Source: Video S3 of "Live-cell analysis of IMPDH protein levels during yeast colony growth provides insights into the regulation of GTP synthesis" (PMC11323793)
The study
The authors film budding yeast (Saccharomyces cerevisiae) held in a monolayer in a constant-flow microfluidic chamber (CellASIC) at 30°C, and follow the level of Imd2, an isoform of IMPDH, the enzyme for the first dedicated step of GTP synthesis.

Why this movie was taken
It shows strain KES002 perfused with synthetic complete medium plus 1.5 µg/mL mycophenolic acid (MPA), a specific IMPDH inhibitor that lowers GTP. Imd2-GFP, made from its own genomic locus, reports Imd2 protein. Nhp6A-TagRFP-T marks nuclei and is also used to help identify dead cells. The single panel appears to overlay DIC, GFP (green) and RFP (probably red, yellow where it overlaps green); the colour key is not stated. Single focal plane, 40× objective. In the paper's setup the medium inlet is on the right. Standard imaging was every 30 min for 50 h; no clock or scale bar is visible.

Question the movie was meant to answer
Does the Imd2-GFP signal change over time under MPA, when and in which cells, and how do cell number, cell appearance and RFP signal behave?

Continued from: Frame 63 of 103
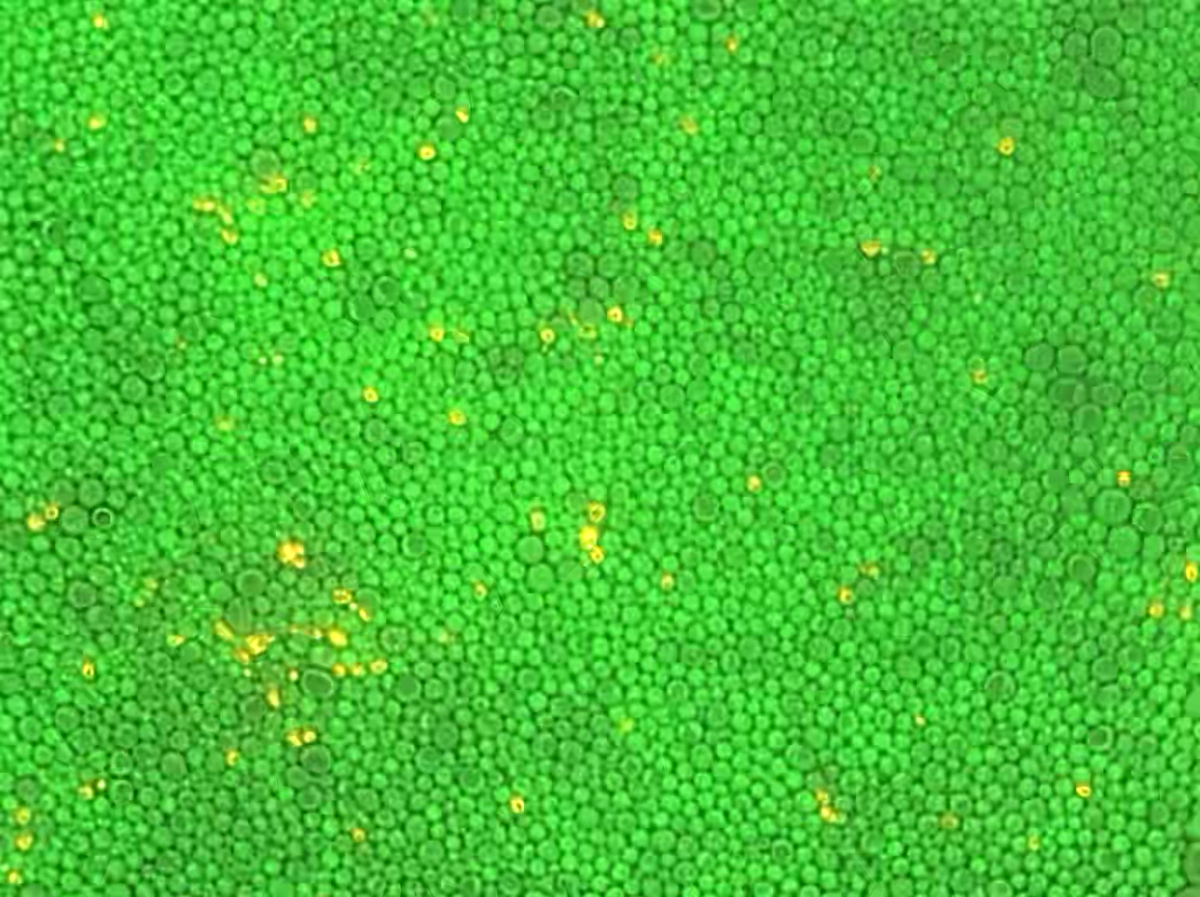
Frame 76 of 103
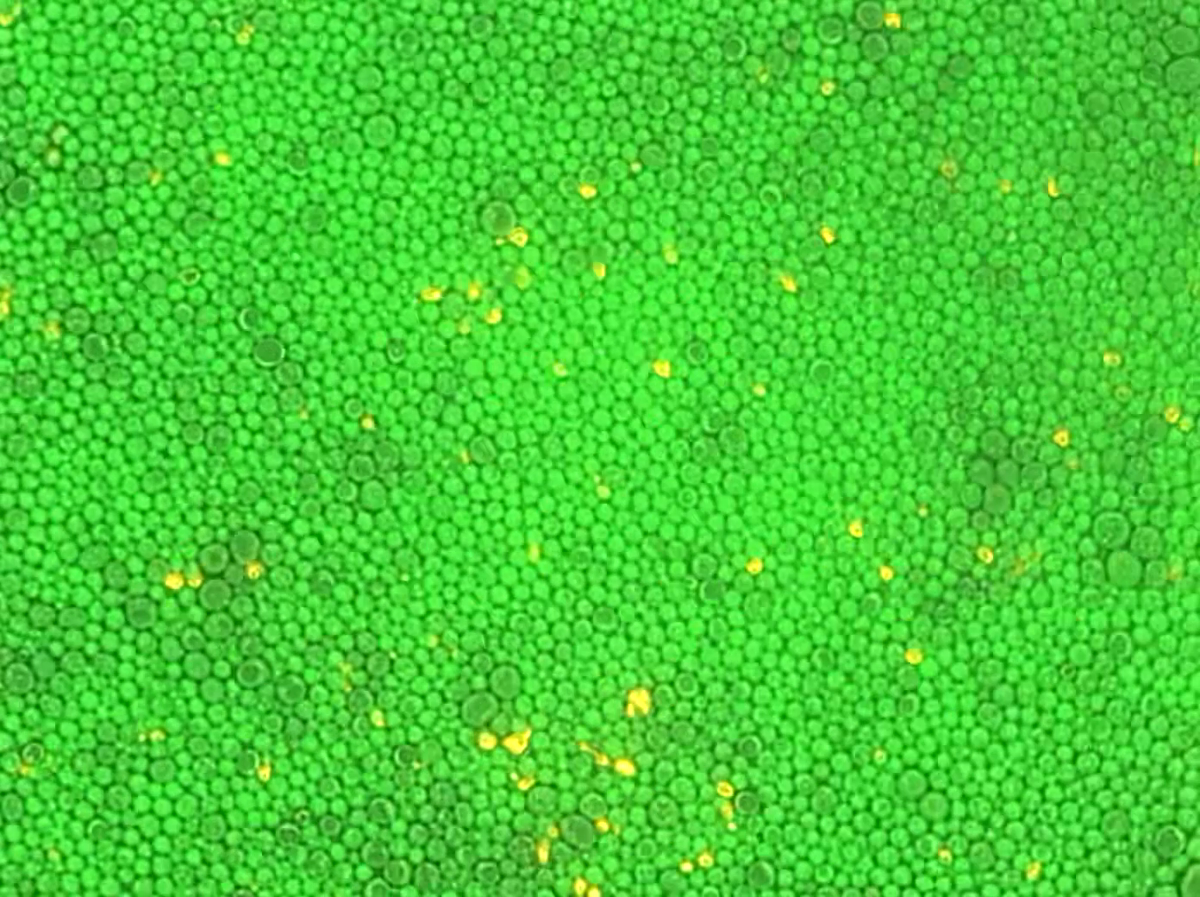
The confluent yeast are still growing within the field, and division between the corpses is now spreading them apart. Over roughly 6.5 h, the large-cell corpse cluster moves about 20 cell diameters toward the presumed inlet, while the corpses near the opposite edge travel less than half as far. The gap between these groups nearly doubles as small Imd2-positive cells fill it, and the corpse cluster itself loosens. Local growth therefore helps drive the flow, which a rigid push from outside would not explain.

Imd2-GFP creeps up by perhaps another tenth across the sheet, bringing it about a quarter above its level when the field filled, with no shutdown. Cell-to-gap contrast does not clearly rise with it, and many cells are near the top of the display range, so real Imd2 accumulation cannot be separated from thicker packing. The brightest zone stays near mid-field as cells pass through it, so illumination or haze probably contributes.

Several dim large cells are carried along for hours without becoming hollow or RFP-bright. That weakens my suggestion that they are failing; large vacuoles or weaker Imd2 expression fit better. Death still occurs: a hollow cell beside the trailing corpses becomes RFP-bright within about 1 h, repeating the earlier sequence.

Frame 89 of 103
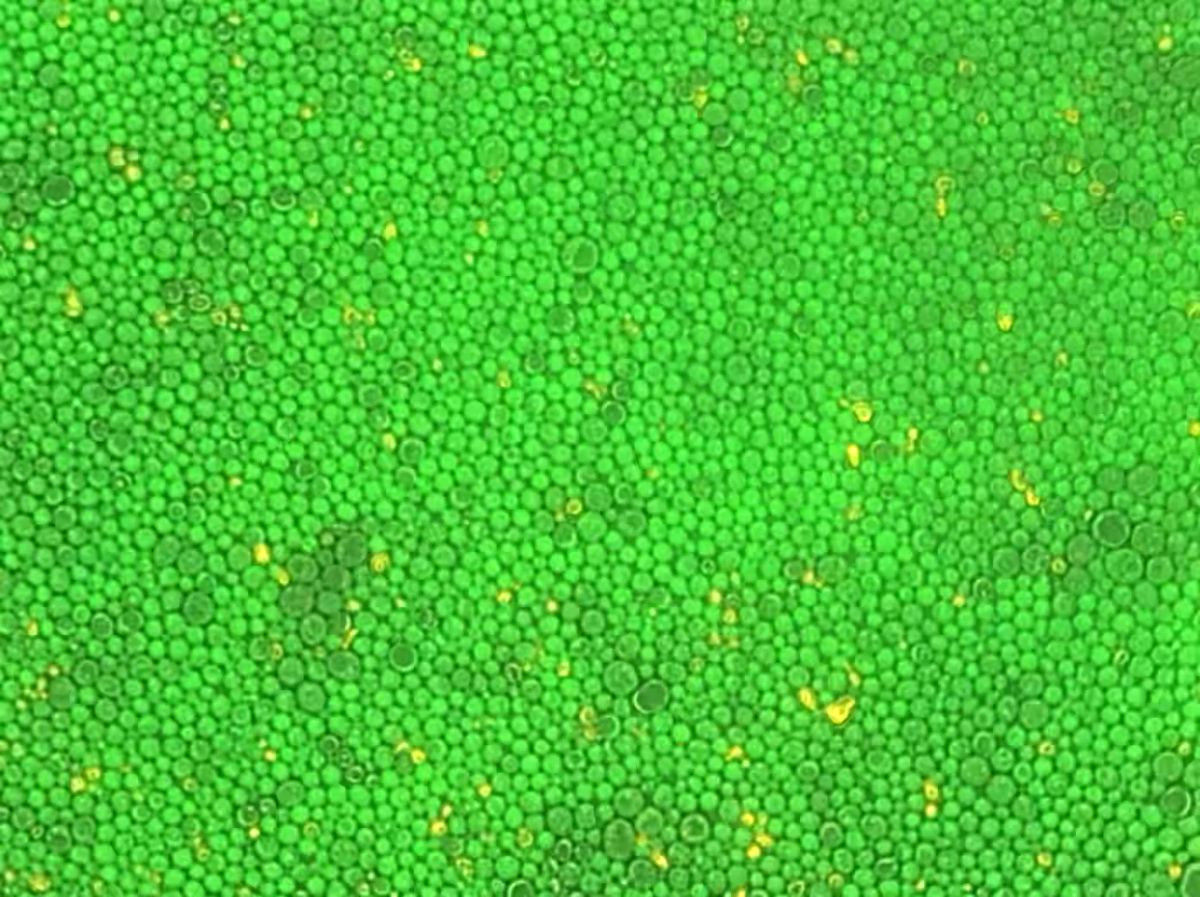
The yeast keep growing as an Imd2-positive sheet, but they move unevenly. Mid-field corpses travel about 20 cell diameters toward the presumed inlet, roughly half of it in the last 2 h, while a dim, large-celled group near the opposite edge moves only about five. Late in the interval, a paired corpse and the large cell beside it appear to separate by several cell diameters within 1 h. Division is too slow for that, so packed cells probably slipped as stored pressure was released.

The dim group appears to roughly double, spreading its flanking corpses apart. This suggests a large, low-Imd2 state inherited within a lineage, perhaps through altered ploidy or large vacuoles, although sorting by flow could contribute.

Not all such cells survive: another dim cluster develops hollow and then RFP-bright members, and a large cell near the corpses darkens within a sharp rim. I was therefore too quick to discount failure. Imd2-GFP remains high in most small cells, with no clear shutdown, so the GTP shortage probably persists.

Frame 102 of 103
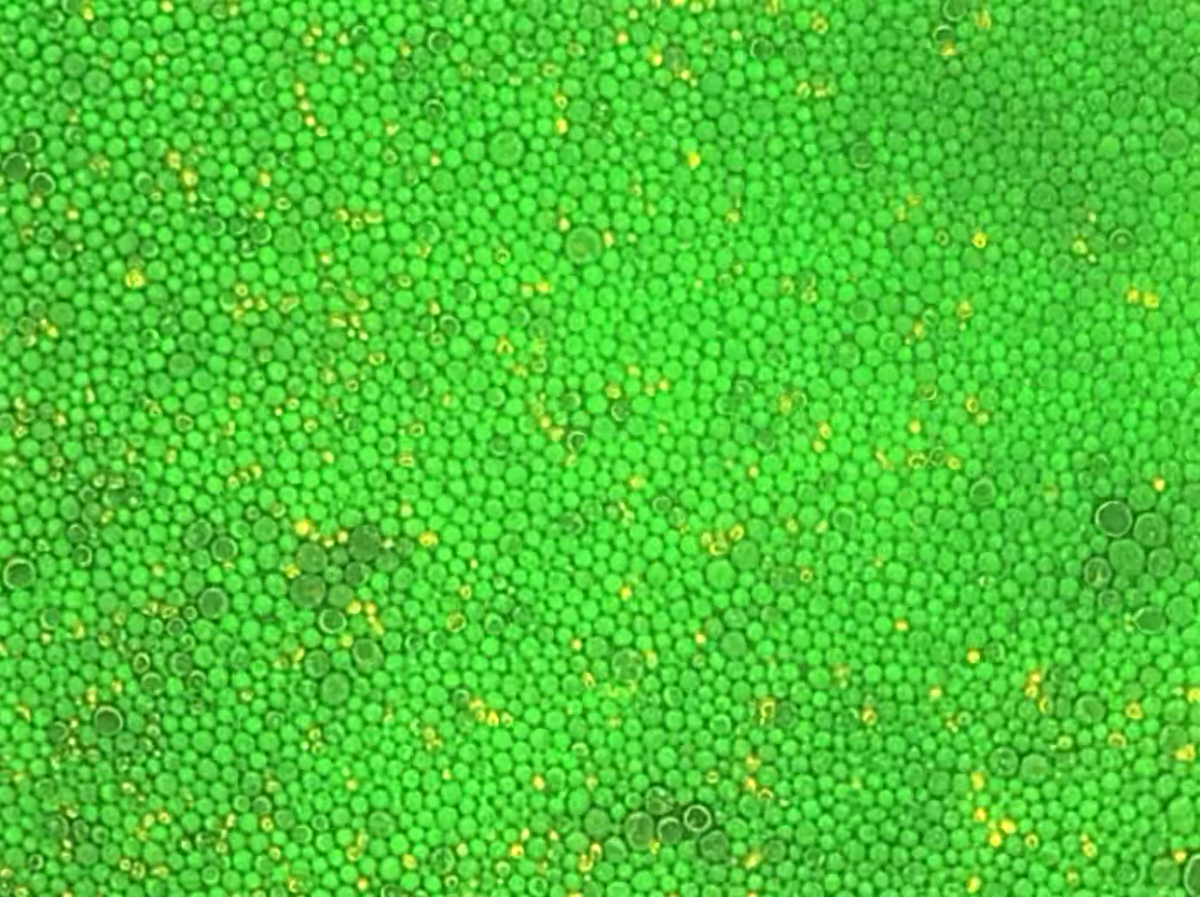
The packed yeast now creep in stops and starts, and death is becoming widespread. Away from the inlet, cells advance about a third of a cell diameter per half hour on average, against about half a diameter in the previous 6.5 h, with near-still intervals followed by jumps. Growth has probably slowed, though back-pressure alone could stall the sheet. Several large dim cells scarcely move throughout, even as a corpse group near the inlet travels over ten cell diameters in the first hour. They are probably wedged beneath the chamber ceiling, which may explain the uneven flow better than stored pressure.

Small hollow or RFP-bright bodies roughly double, most densely in the half away from the inlet. In other yeast monolayers fed from one side, glucose and growth fall with distance from the supply (PMC6624017). The same authors' untreated and guanine-fed sheets also gather RFP-bright bodies late and on that side, so crowding and poor supply could account for much of this without MPA. Prolonged GTP stress and weaker export of corpses may add to it.

Imd2-GFP stays high in most living cells and now slips back only slightly. The first rise came in isolated cells and was absent from isolated untreated cells, so it fits MPA-induced GTP shortage; any crowding-linked rise in the full sheet remains mixed with haze.

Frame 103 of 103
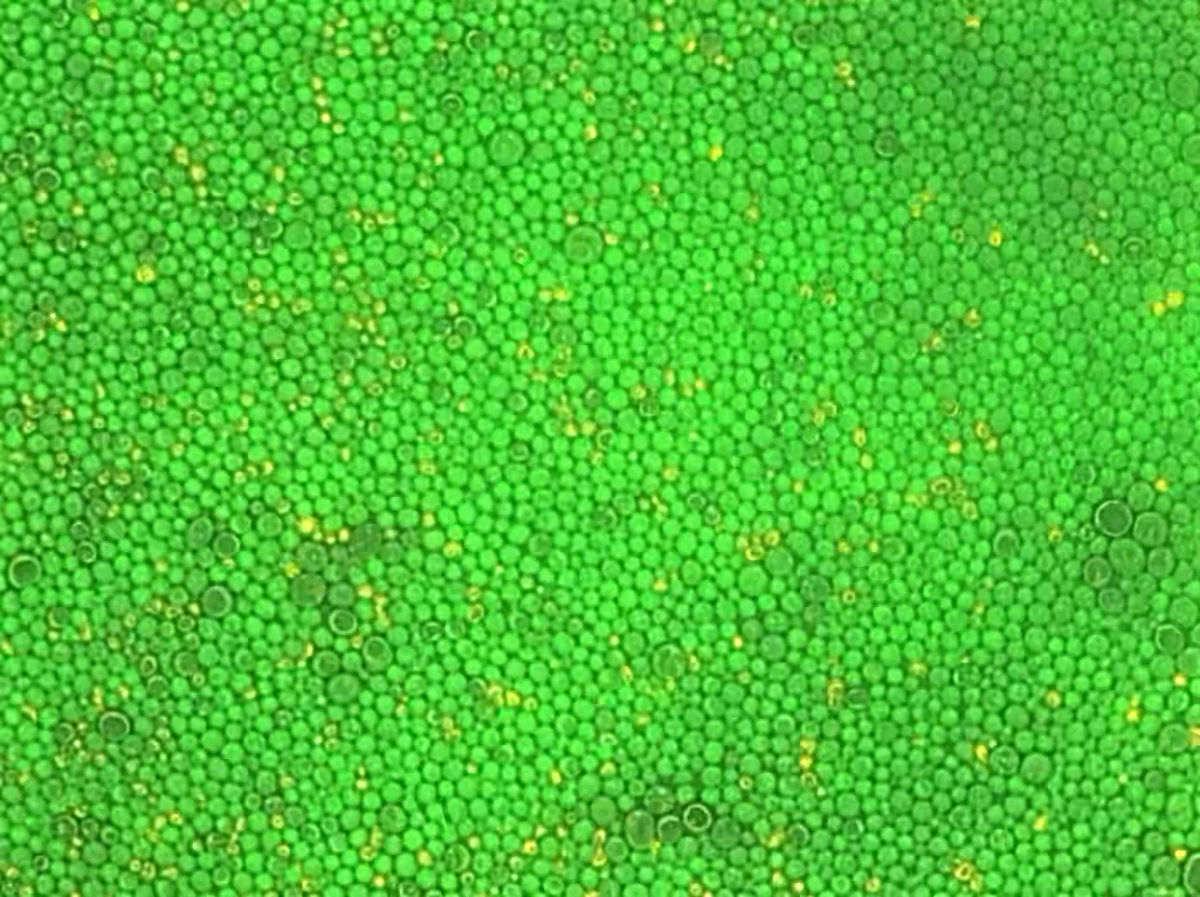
The packed yeast are still moving, now in another surge of their stop-and-go creep, as a shearing stream rather than a uniform sheet. Over this last interval, corpses away from the inlet shift by less than about one cell diameter, mid-field ones by one to two, and a corpse group in the lower centre by about three. Growth pressure may be released unevenly as cells slip, because division could hardly create such a jump in about 30 min.

Several large cells, including most of the group near the inlet, hold their places while smaller cells pass. Two mid-field large cells do move, so size alone does not pin them; contact with the ceiling remains a likely cause.

Imd2-GFP persists in most intact cells, and no clear new wave of death appears. The culture ends with Imd2 still on and survival uneven: high Imd2 accompanies continued growth under MPA, but does not by itself show that GTP was restored.

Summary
IMPDH commits IMP to GTP synthesis. From other work, low GTP shifts IMD2 initiation from upstream G sites, whose transcripts are degraded, to a downstream A that yields mRNA for Imd2, a relatively MPA-resistant isoform (PMC3325174). Assuming 30-min intervals, the yeast bud from the start with faint Imd2-GFP. Imd2 rises from about 2.5 h, is clear by 4 h, levels off in isolated cells by about 10 h and fills nearly every intact cell by 13 h. It then stays nearly level to about 23 h while colonies expand, so synthesis must offset dilution by growth. The cells merge into a sheet at about 23.5 h and fill the field by 25.5 h; growth then pushes cells out, in a slowing, uneven creep. The full sheet brightens by about another quarter up to 37.5 h, which could be more Imd2 or thicker packing. Deaths begin at 2.5 h, stay scattered, and become widespread late, densest away from the presumed inlet, yet most cells remain Imd2-positive at 51 h. Imd2 probably helps sustain growth.

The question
Yes for a first rise. Imd2-GFP climbs under MPA from frame 6, is plain by frame 9 and nearly universal by frame 27, in mothers and buds; some large cells stay dim. Isolated cells in the authors' untreated and guanine-fed movies show no such rise, so it goes with MPA. A second, crowding-linked rise is possible: the full sheet brightens between frames 52 and 76, as in their second MPA movie but not in the guanine-fed sheet. Haze and display saturation prevent a firm answer, and brightness cannot be compared absolutely between movies. Cell number increases until the field fills (frame 52), but arrivals, departures and later export prevent a growth rate. Dying cells turn hollow and lose Imd2-GFP, then become RFP-bright (frames 9–11, 37–41, 49–51); untreated cells show no such bodies while sparse. The late increase in bodies (frames 82–102) also occurs in the untreated sheet, so it need not be due to MPA. Nuclei are not clearly resolved in living cells.

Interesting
Dying cells lose Imd2-GFP before gaining whole-cell RFP signal, usually within about 0.5–2 h. Membrane leakage or proteolysis could come first, with autofluorescence or released marker following. I am fairly confident of the order, not the mechanism. Test it with propidium iodide, an untagged strain and a vacuolar protease mutant.

Large cells often stay dim, and one such group appeared to double between frames 76 and 89. This could be an inherited state, such as higher ploidy, or simply large vacuoles excluding Imd2. Confidence is low, because flow could sort cells by size and some large cells are pinned while others stream past. Test it with vacuole dye, DNA-content measurement and lineage tracking before crowding.

Deaths cluster early within particular colonies (frames 9–27) and later in the half away from the presumed inlet (frames 92–103). The early deaths go with MPA and may reflect lineage vulnerability; the late pattern is shared with untreated and guanine-fed sheets, so local starvation is the simpler guess, and corpse transport could contribute. Test it with lineage statistics, reversed flow, and MPA plus guanine at equal density.

